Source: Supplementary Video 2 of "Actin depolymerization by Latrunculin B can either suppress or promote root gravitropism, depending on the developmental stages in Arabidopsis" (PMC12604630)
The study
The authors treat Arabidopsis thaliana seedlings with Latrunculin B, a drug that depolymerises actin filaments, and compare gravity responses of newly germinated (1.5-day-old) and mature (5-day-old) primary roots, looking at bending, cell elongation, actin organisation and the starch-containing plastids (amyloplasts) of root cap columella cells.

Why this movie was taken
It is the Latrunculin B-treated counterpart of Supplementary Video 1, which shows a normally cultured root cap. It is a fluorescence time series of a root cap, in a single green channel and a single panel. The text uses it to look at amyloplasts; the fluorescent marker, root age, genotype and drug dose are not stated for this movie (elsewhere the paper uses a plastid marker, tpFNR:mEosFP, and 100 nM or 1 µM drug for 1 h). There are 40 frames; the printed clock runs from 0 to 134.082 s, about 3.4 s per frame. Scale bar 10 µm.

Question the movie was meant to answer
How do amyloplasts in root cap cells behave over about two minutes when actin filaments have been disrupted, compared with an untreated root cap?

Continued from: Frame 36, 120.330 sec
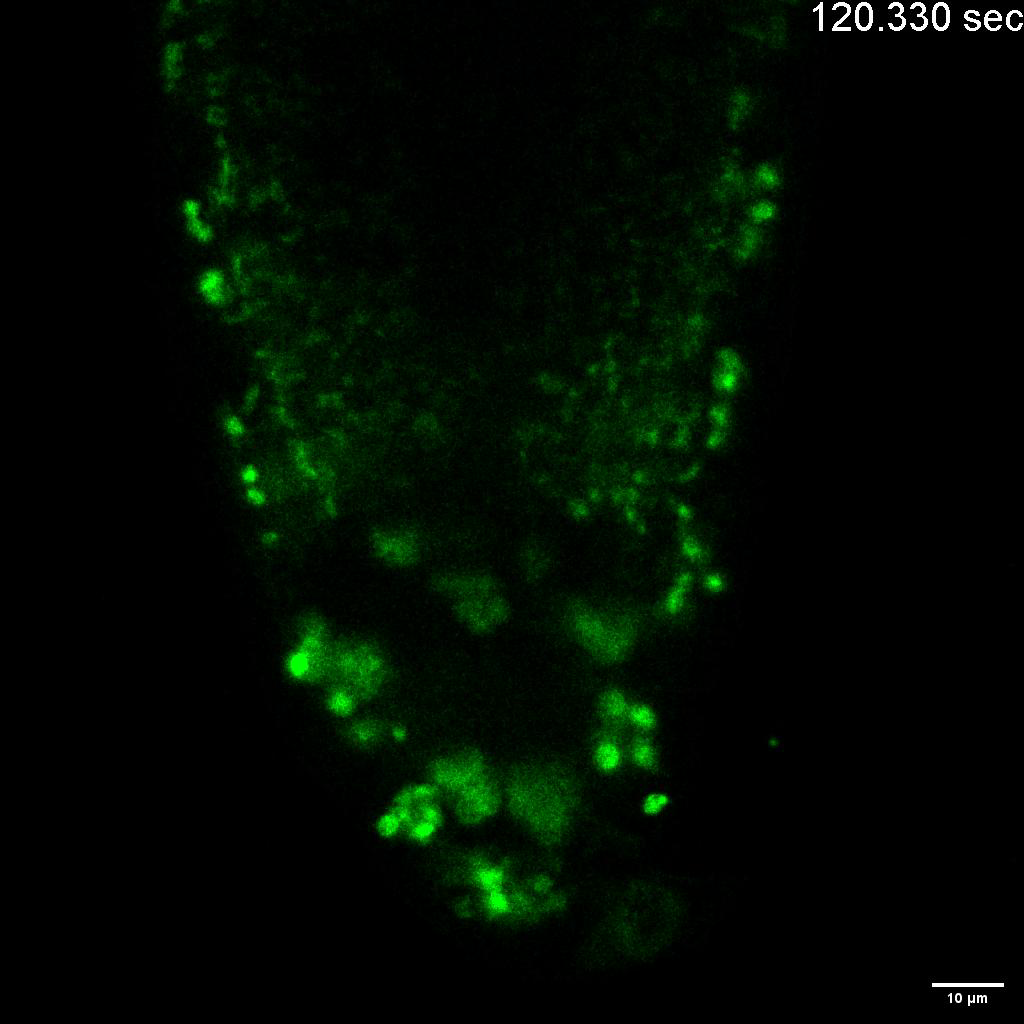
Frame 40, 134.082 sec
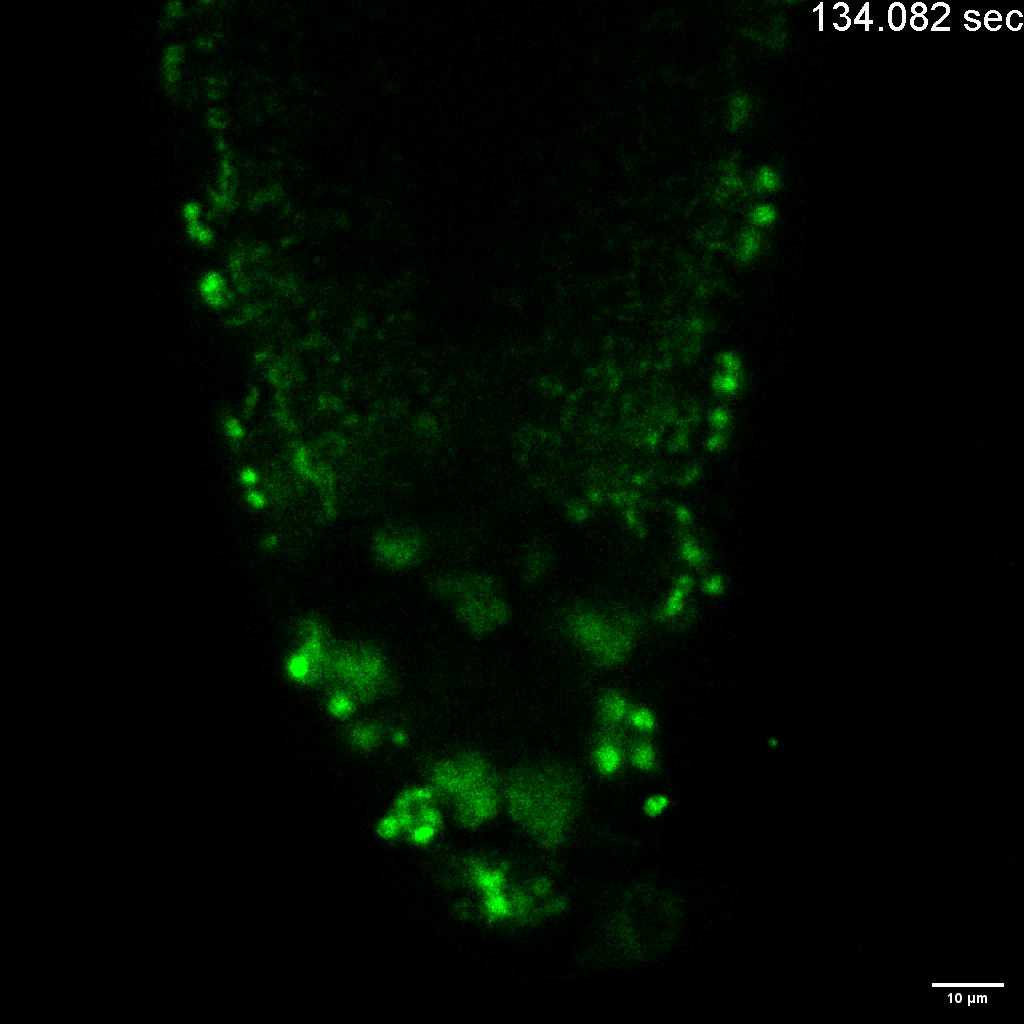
The amyloplasts end the movie as they began, caged in their groups: after 134 seconds, no plastid has visibly been carried between clusters or sunk away from its neighbours. The square, its two-lobed neighbour and the ring-shaped cluster keep their members. The small round body on the flank stays beside its dim plastid but jitters by half a micrometre or more, brightening until about 131 s and dimming only in the last frame. A free body rattling in and out of focus fits that well; a detached stromule remains possible.

The cap advances another third of a micrometre or so against the stationary speck, with no visible stretching between tip and flank. If this is growth, elongation lies farther back.

Lost actin-myosin activity probably contributes to the stillness, with crowding damping thermal motion. In the untreated companion cap, plastids stay in their cells too but shuffle more, and those at its tip change arrangement by 1–2 µm. Stillness here need not mean lost gravity sensing: in Arabidopsis roots, Latrunculin B is reported to increase columella amyloplast sedimentation and to enhance bending (PMC5049384). One root per condition cannot attribute the difference to the drug, and sensing needs a reorientation test.

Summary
Columella cells of the root cap sense gravity through dense, starch-filled amyloplasts that settle in the cell, and actin and myosin normally stir and tether them. In this Latrunculin B-treated cap, the presumed plastid signal shows amyloplasts staying caged in their groups from 0 to 134 s. The flank square of four plastids, its solitary neighbour and the clusters keep their members, and none is visibly carried away or sinks from its group. Small plastids farther back also broadly hold their pattern, but they do so in the untreated root too.

Only small or slow local changes occur. One central deep cluster spreads about 2.6 µm rootward over the movie, one flank cluster resolves into a ring from about 45 s, the solitary plastid looks two-lobed from about 103 s, and a small body appears beside a flank plastid at about 113 s. Focus change could explain the deep cluster and the body, and saturation giving way to fading helps explain the ring and the lobes. The cap moves about 3.7 µm tipward as a unit, from growth or drift. The signal falls by more than 60%, mostly through bleaching, which limits late detail.

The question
Partly. With actin disrupted, amyloplasts remain almost immobile within their groups for about two minutes: comparing 0, 34, 69, 103 and 134 s shows the same neighbours at nearly the same spacing once the cap's shared movement is removed. The untreated cap (Supplementary Video 1) also lacks fast runs and exchange between cells, but its plastids shuffle more. Typical local shifts over about half a minute are near 0.4 µm there against 0.2 µm here, and its tip plastids rearrange by 1–2 µm. Among the young plastids behind, the two roots barely differ. Reduced actin-myosin stirring in the columella is therefore the likely reading, on a background of crowding. One root per condition, with different brightness, saturation and possibly age, cannot establish the drug's effect. Actin and gravity's direction are not shown, clusters also occur in the untreated cap, and sedimentation after reorientation is untested; other work reports that Latrunculin B increases it (PMC5049384).

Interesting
Two plastid projections fade. The point on a square-group plastid is clear at 0 s and still present at 34 s, faint by 69 s, and lost by about 90 s; another flank plastid's extension gives way to a separate body at 113 s. Stromules may retract or break without actin support, since actin anchors them in leaf cells of another plant (PMC5815851). Confidence is low: the pointed plastid itself dims more than most of its neighbours, outer tip plastids fade unusually fast and the outside speck brightens about fivefold, all signs of a shifting focal plane. Fast z-stacks with plastid and actin markers, with and without drug, would test it.

The cap advances steadily, about 3.7 µm overall, while the outside speck moves only about 1 µm. Growth at up to roughly 100 µm per hour may continue despite the drug; the untreated cap advances about 4.1 µm tipward in the same time, so no slowing is evident. Confidence is moderate to low, because the speck is not a proven reference; fixed beads and longer imaging would test it.

The large, dim cell beside the tip carries diffuse signal around a darker centre instead of distinct plastids. It travels with the cap and loses only about 30% of its signal, half the loss of typical plastids. It could be an ageing outer cap cell, since such cells lose their large amyloplasts and become vacuolated before detaching (PMC9245187), with leaked marker or autofluorescence, or a cell entering focus. Confidence is low; z-stacks with viability and cell-death markers would distinguish them.

